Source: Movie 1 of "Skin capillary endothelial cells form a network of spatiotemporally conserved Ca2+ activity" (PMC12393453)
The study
The authors use two-photon microscopy to film calcium in the capillary plexus of hairless paw skin in live, anaesthetised adult mice, and study how this signalling is organised and regulated.

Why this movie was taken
It is part of the basic description of normal, uninjured skin, with no drug treatment. Genotype: VECadCreER; LSL-GCaMP6s; LSL-H2B-mCherry, induced with tamoxifen so that endothelial cells express both reporters. Green is GCaMP6s, a calcium sensor that gets brighter when calcium rises; magenta is H2B-mCherry, which marks endothelial nuclei. One panel. The recording is 300 time points, 3.44 s apart (17 min 12 s), each from optical sections 3 µm apart through 12 µm. A clock is printed at lower right. Scale bar 20 µm. The movie ends with a maximum intensity projection of GCaMP6s over the whole recording, in a fire colour scale (Lo to Hi); this is a summary image, not a time point.

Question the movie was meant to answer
What does calcium do, over space and time, in the endothelial cells of undisturbed skin capillaries?

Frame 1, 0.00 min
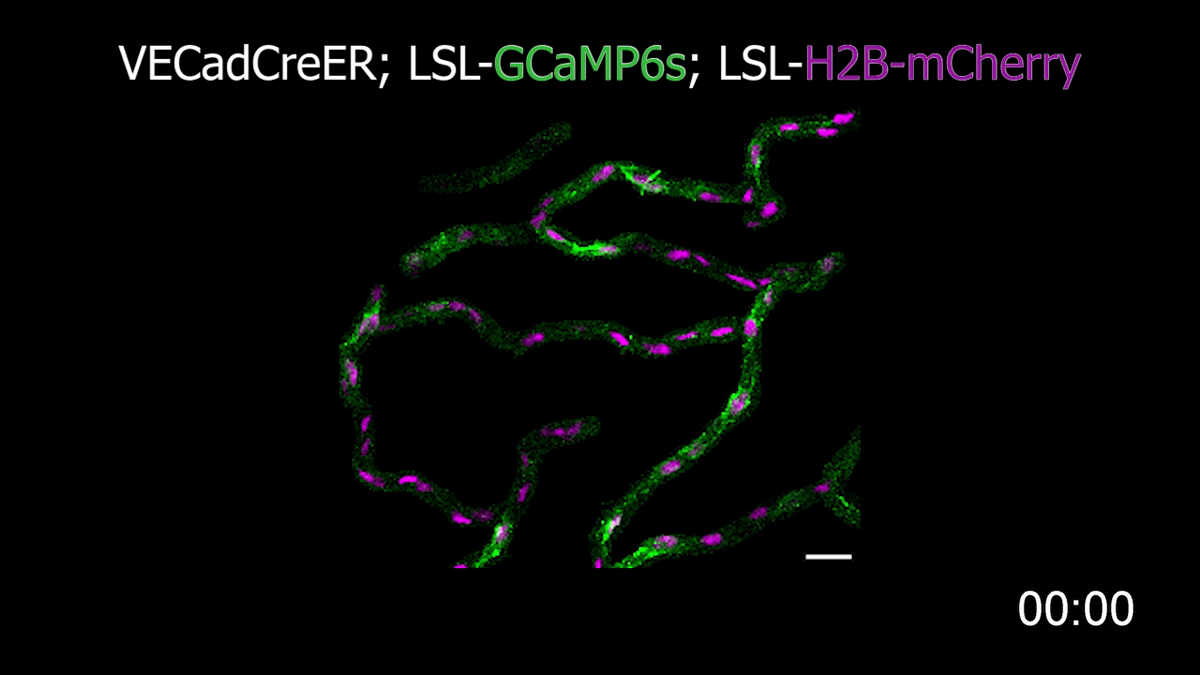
The skin capillary plexus is a branching network of narrow tubes, each walled by a single layer of thin endothelial cells that line the blood and exchange gases, nutrients and signals with the tissue. H2B-mCherry marks their nuclei, most of them stretched along the vessel axis, and GCaMP6s reports calcium in the cells themselves. Tubes that seem to stop probably continue above or below the 12 µm imaged.

In endothelium generally, flow and receptor ligands raise calcium through release from the endoplasmic reticulum, often IP3-driven, and entry across the plasma membrane; pumps then restore the low resting level. These rises can drive nitric oxide production, alter junctions and influence neighbouring cells. The recording asks which cells signal without injury or drugs, how often, and whether they act alone or together.

At the start, the endothelium is already uneven. One cell just beyond the upper-left branch point has a strong GCaMP6s signal along its body, another on the upper loop outlines thin, pointed extensions, and cells in the long right-hand vessel and at the lower edge are moderately bright. Most other segments, including the middle cross-vessel, are dim. This suggests cell-by-cell differences in calcium, but reporter expression could also differ; only changes over time can separate the two.

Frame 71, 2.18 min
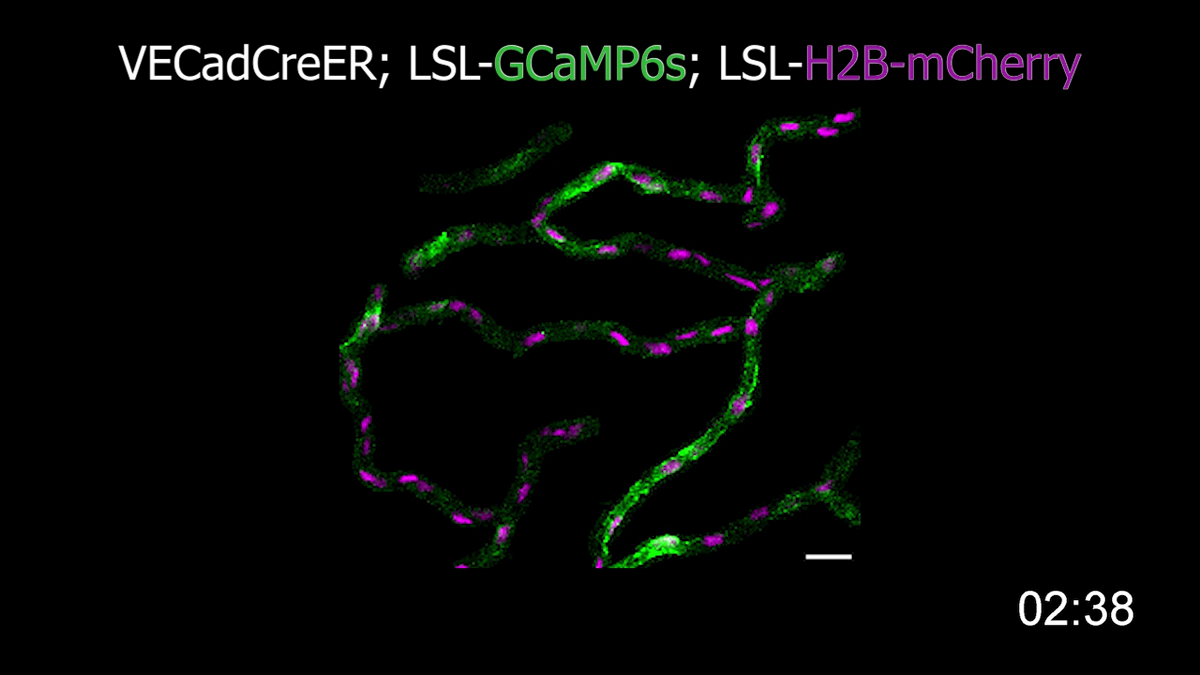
Individual endothelial cells in resting capillaries are raising and clearing calcium on their own schedules. Past the upper-left branch point, GCaMP6s rises around the first nucleus at 0:17 on the clock and nearer the second at 0:27, repeats that order at 1:08 and 1:32, then fades. In the middle cross-vessel, the leftmost cell gives two pulses, near 0:27 and 0:44-0:58, and is quiet by 1:12. A stretch near the vessel's right junction flares around 0:51-0:58 while the cells between stay dim, so no wave along that tube is evident. The cell just before the lower-right junction fires several times between 0:20 and 2:31. By 2:38 a lower-edge cell and one flank of the upper loop are bright.

The tube entering the branch point from the left differs: signal appears midway along it at 1:43, stretches along one wall at 1:50, and lies beside the branch point by 2:00, where it stops. This shift of about 15 µm in 15 s could be a rise running along one thin cell, or passing to an overlapping neighbour.

The long right-hand vessel stays active while its brightest stretch shifts. Nuclei stay in place, so these are real calcium changes, and reporter expression alone cannot explain the initial unevenness. In artery endothelium, spontaneous store release comes from IP3 receptors (PMC6891240); the brief rises here probably reflect similar release and pump clearance, with longer ones perhaps needing entry. The trigger is not visible.

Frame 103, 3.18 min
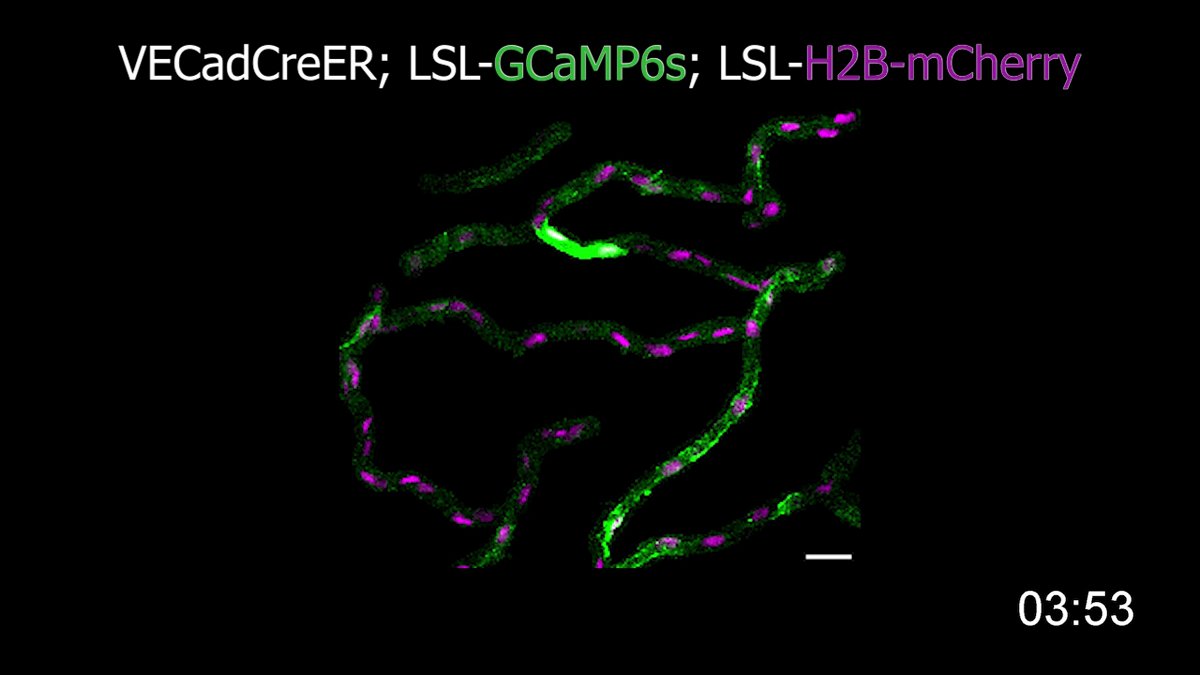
Some endothelial cells are now signalling repeatedly, while many neighbours stay quiet. Just past the upper-left branch point, GCaMP6s rises by 2:52 on the clock near the second nucleus, then around the first by 3:05. It falls around the second first and partly around the first by 3:33, then climbs again, peaking around the first nucleus at 3:40 and the second at 3:53. Two adjacent cells may therefore be rising in overlapping, unequal phases, perhaps coupled through gap junctions. Either region can lead, and the signal does not continue clearly down the tube.

The long right-hand vessel's sustained activity now resolves partly into local pulses: its upper stretch flares at 3:16 and fades by 3:26-3:33, while its lower end rises, dips and rises again. The leftmost middle-vessel cell gives only a small, brief pulse near 3:16.

At the lower-right junction the active cell changes. The cell just before it falls silent for over a minute, while the cell just beyond gives a strong pulse from about 3:20 to 3:50. These neighbours are therefore not firing together. Such repeats fit cycles of store release, pump clearance and refilling, with cells differing in excitability or local stimulus; neither mechanism is shown directly.

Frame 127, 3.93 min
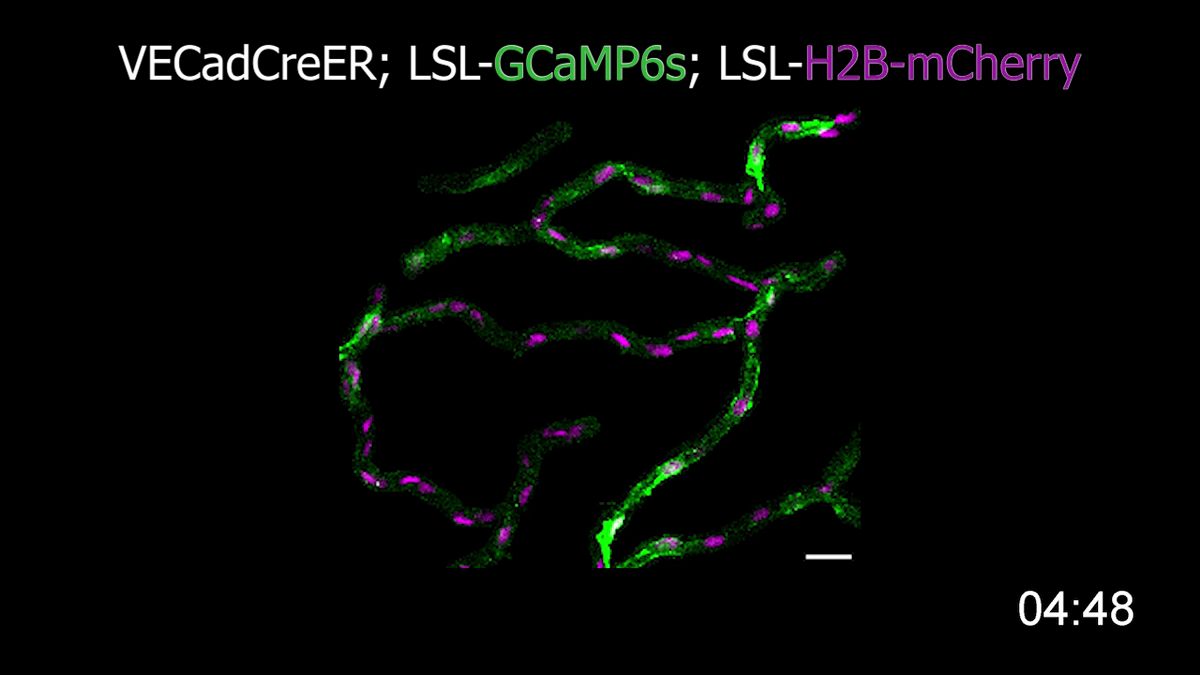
Activity has passed to a new set of cells while the earlier strong response ends. The pair past the upper-left branch point stays high to 4:00 on the clock, then declines over about 45 s. Signal around the first nucleus, which peaked earlier, falls by 4:14, while the second stays high past 4:21, supporting two overlapping cells with separate clearance. This slow fall probably reflects pumps working against continued release or entry.

Elsewhere, the upper-loop cell rises from 4:11 and fades after 4:28, and cells at the right-hand junction peak around 4:21-4:28. In the upper-right vessel, GCaMP6s brightens briefly at the far end at 4:21-4:28 and clears by 4:31. At 4:42 the cell between the bend and the far end flares, and the descending limb follows from 4:45. That second sequence, between neighbours a few seconds apart, could mean short-range spread through gap junctions or IP3, but independent firing would look the same.

The long right-hand vessel's lower end dips near 4:11-4:21 and surges again from about 4:28. At 4:48 the cell at the junction of the middle vessel with the left side brightens, while the leftmost cell within the middle vessel stays quiet. These two neighbours therefore signal separately, and most of the middle vessel remains silent.

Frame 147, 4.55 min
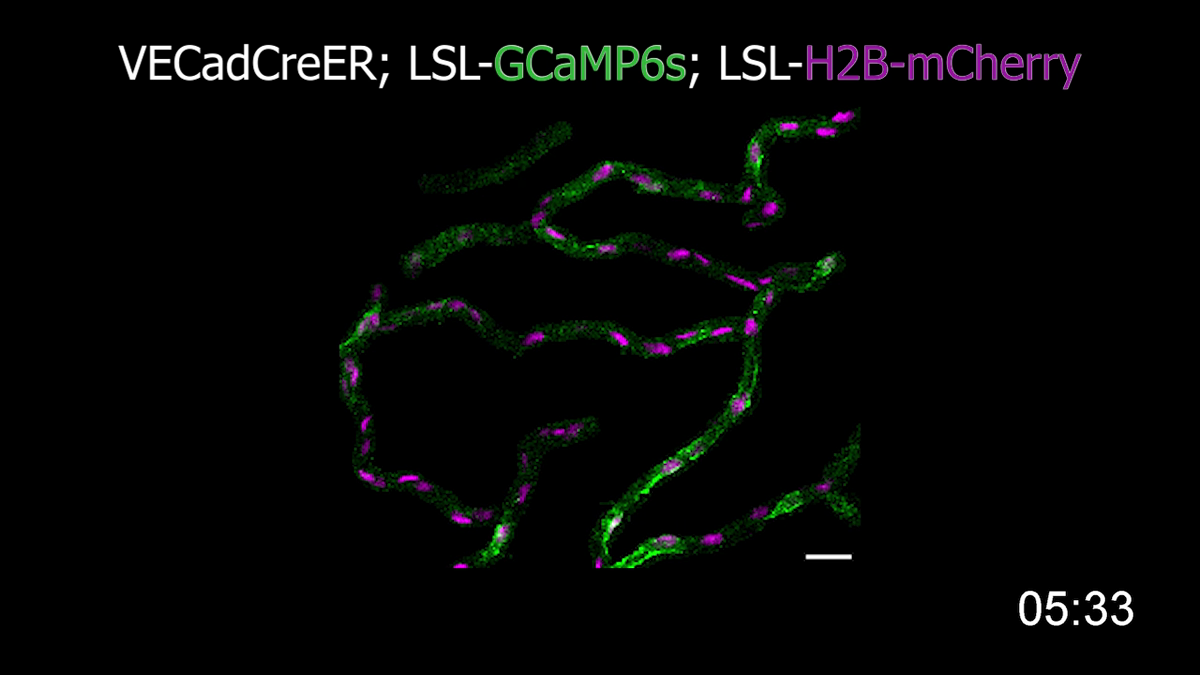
Neighbouring endothelial cells are ending their responses separately. In the upper-right vessel, GCaMP6s toward the far end fades by 4:59 on the clock. The descending limb dips slightly at 4:52, climbs to its peak at 5:06, holds to 5:16 and then drops close to baseline by 5:33. The cells just below stay dim. If a messenger did pass into the limb, it travelled no farther, and the limb's later peak suggests that this cell renewed its own release or entry before pumps took over.

Activity also shifts elsewhere. The cell beyond the lower-right junction fires near 5:06, the bend of the upper loop brightens modestly around 5:09, the leftmost middle-vessel cell gives a brief pulse at 5:13, and signal returns around the first upper-left nucleus at 5:23 without a matching rise at the second. The cell in the branch below the lower-left junction, which pulsed at 1:32, 2:00 and 4:31, rises again by 5:33, and signal increases at the tip of the short right-hand branch. These sites are far apart, favouring local triggers over one network-wide wave.

The long right-hand vessel's lower end finally weakens after about a minute at high calcium, although the vessel remains active; most middle-vessel cells stay quiet.

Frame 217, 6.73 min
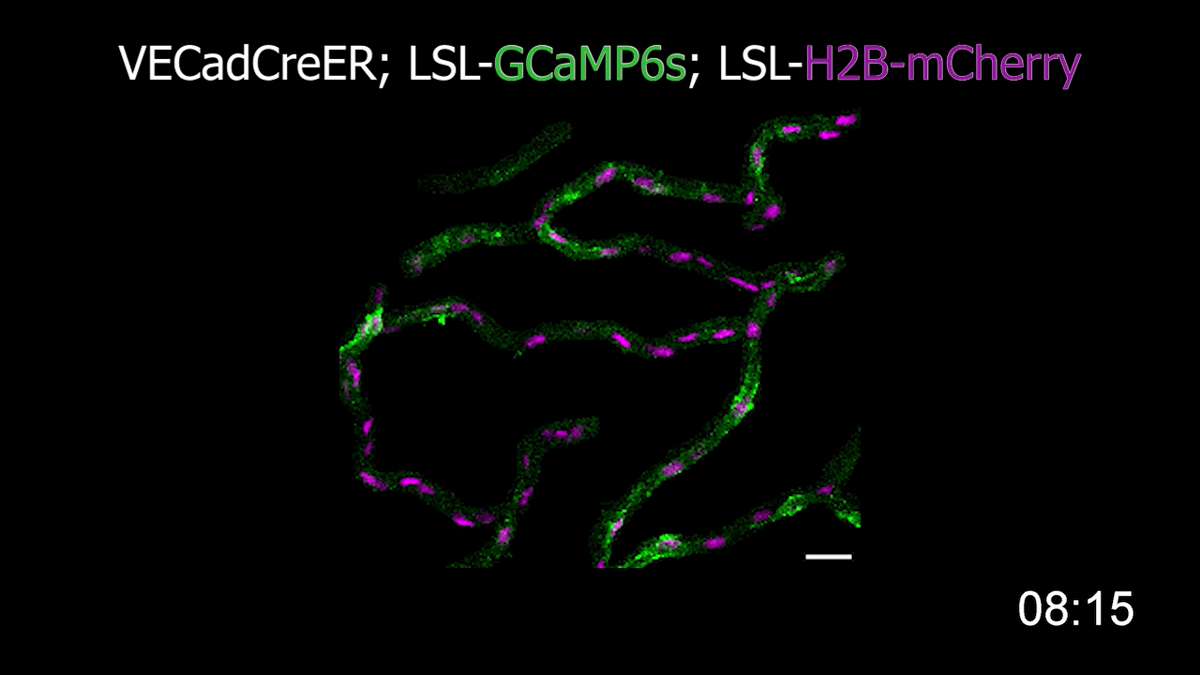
Particular endothelial cells fire again, each at its own pace. The cell around the second nucleus past the upper-left branch point rises at 5:50 on the clock, reaches about 2.5 times its resting GCaMP6s signal between 6:32 and 6:59, gives a smaller peak at 7:34 and is quiet by 7:54. Its neighbour around the first nucleus stays comparatively low, so this time the pair does not rise together, and any gap-junction coupling is weak or conditional. The separate peaks suggest repeated release, perhaps helped by entry, more than one smooth two-minute plateau.

The leftmost middle-vessel cell gives a shorter pulse, strong at 6:52 and largely gone by 7:20, fitting store release cleared by pumps. The branch below the lower-left junction pulses at 5:37, 6:21 and 7:03, then falls quiet.

In the tube entering the upper-left branch point, signal again shifts toward the branch point, first over about 6:42-7:06 and again from 7:44. It runs partly along one thin wall streak and stops within about 25 µm, so calcium may spread within one cell or a few cells without becoming a network wave.

In the long right-hand vessel, the upper stretch brightens at 6:01-6:08, the lower end surges at 7:16, and signal around the upper nucleus returns by 7:34. An upper-loop cell flares at 7:40, and the left junction cell at 8:01-8:11. Most of the middle vessel stays dim.

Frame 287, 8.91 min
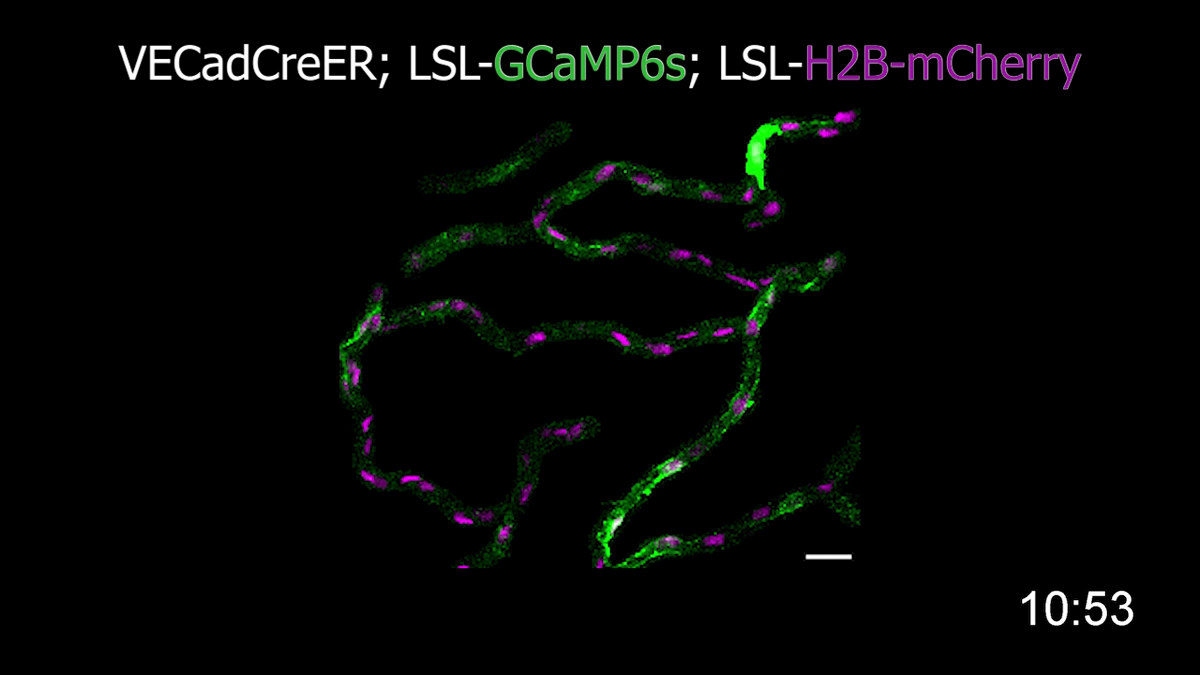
Particular endothelial cells keep firing while most middle-vessel cells stay quiet, so activity follows cell identity more than position along a flow path. The leftmost middle-vessel cell holds one response of about half a minute, from 8:42 to 9:10 on the clock, and is dim by 9:27. Its strong responses so far, near 0:27-0:58, 6:52 and 8:49, are separated by very different intervals with only small pulses between, so no regular refilling clock is evident. The left junction cell beside it fires later, at 9:37-9:55, after the first has cleared. The cell in the branch below the lower-left junction fires at 8:39 and again at 10:02, each time quieting within about 25 s.

Past the upper-left branch point, GCaMP6s spans the pair at 8:42, concentrates near the second nucleus at 9:06, then lies nearer the first at 9:24-9:34 and fades by 10:02. Their overlap returns, but unevenly, so coupling remains uncertain.

The upper-right descending limb, dim at 10:26, is the strongest signal by 10:53, with cells on either side dim. This favours a cell-intrinsic or very local trigger, though earlier, delayed input cannot be excluded. The cell before the lower-right junction continues its frequent pulses, and the long right-hand vessel its shifting ones.

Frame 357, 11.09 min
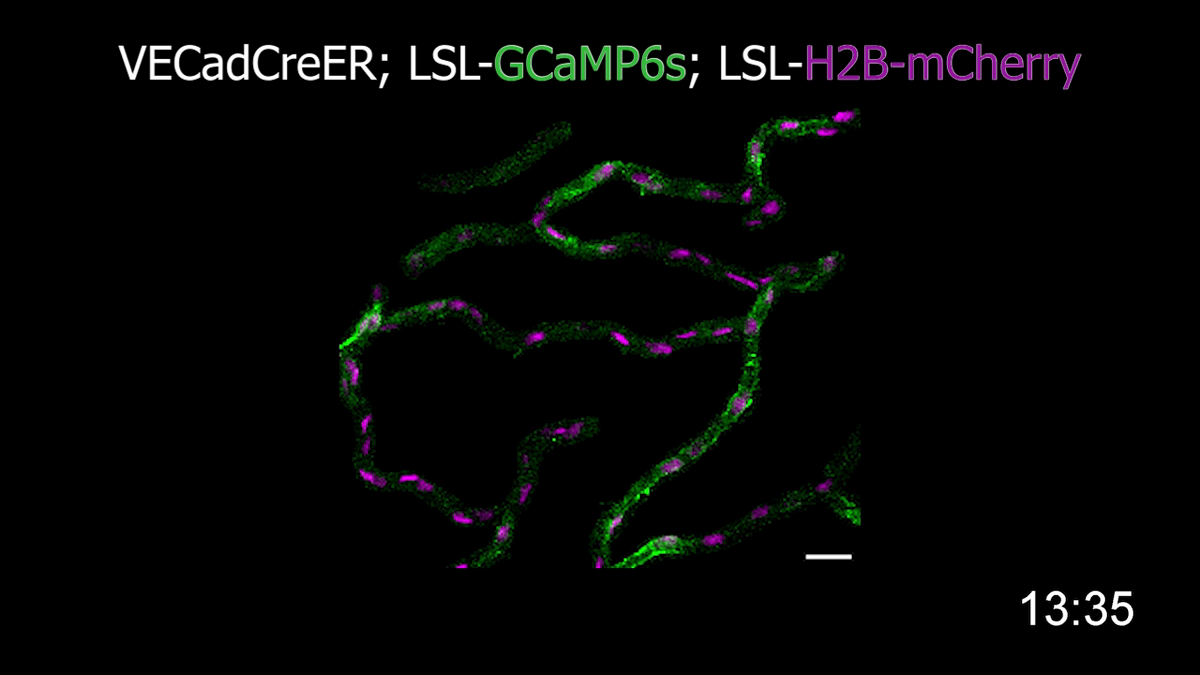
Calcium pulses keep appearing in scattered endothelial cells and clearing before a wave forms. The upper-right descending limb has lost its strong GCaMP6s signal by 11:21 on the clock, when the loop's lower arm and the long right-hand vessel just below the middle-vessel junction flare. Both are quiet by 11:48, fitting brief release followed by pump clearance. The loop's lower arm fires again from 11:58, first nearer the second nucleus, with the first joining briefly at 12:16.

The strongest burst belongs to the cell just before the lower-right junction: it rises within one 3.4 s time point at 11:52 and keeps peaking for about a minute, to 12:54. Its fall between peaks is incomplete, which suggests that release restarts before pumps finish. The cell beyond the junction becomes active as this burst ends, so the two neighbours are not simply sharing each rise.

The upper-right far end brightens modestly at 12:16, over a minute after the descending limb. Earlier it led, so the reversed order and long gap weaken the case for fixed-direction spread between them.

The long vessel's lower end surges twice, at 11:52-12:26 and 12:40-13:11. The leftmost middle-vessel cell is quiet apart from a small rise near 12:50, although it fired strongly earlier; its activity is therefore intermittent, and changing local input could explain that.

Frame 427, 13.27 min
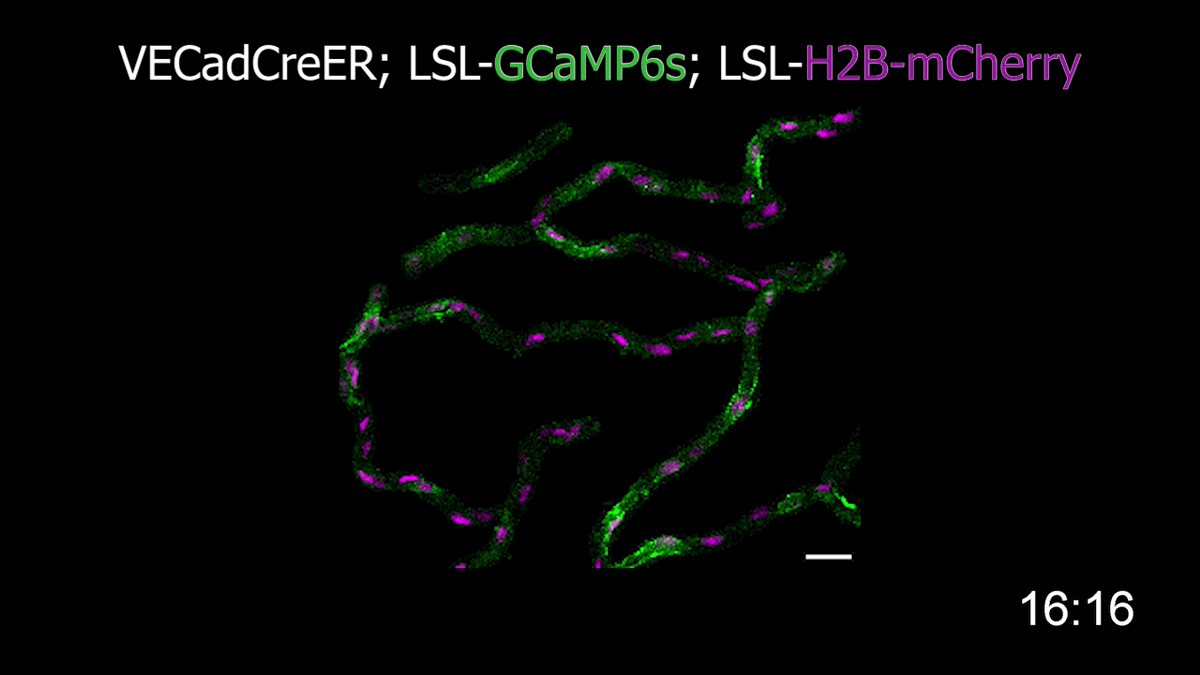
Individual endothelial cells continue to fire out of step, even where they adjoin. The junction cell where the middle vessel meets the left side is moderately bright at 13:35 on the clock and falls by 14:06. The leftmost middle-vessel cell beside it then pulses at 14:30 and 14:40, and the cell just below the junction flares at 14:44-14:54. The junction cell between them stays near its resting level throughout and brightens only modestly near 15:21, which argues against a wave passing through it.

Past the upper-left branch point, GCaMP6s rises modestly around the first nucleus at 14:02, more strongly nearer the second at 14:16-14:30, again near the second at 15:08, and in both together at 16:06. Earlier the second often led, so any coupling has no fixed direction. Around 14:57-15:08 the far end of the tube entering that branch point and an upper-loop cell also fire.

Quieter cells join too: one in the lower-left vessel pulses at 15:28 and has mostly cleared by 15:49. The isolated upper vessel brightens by 16:03-16:16, as it did several times before. The lower-edge cell stays bright throughout but changes little, so its level may reflect strong reporter expression as much as sustained calcium.

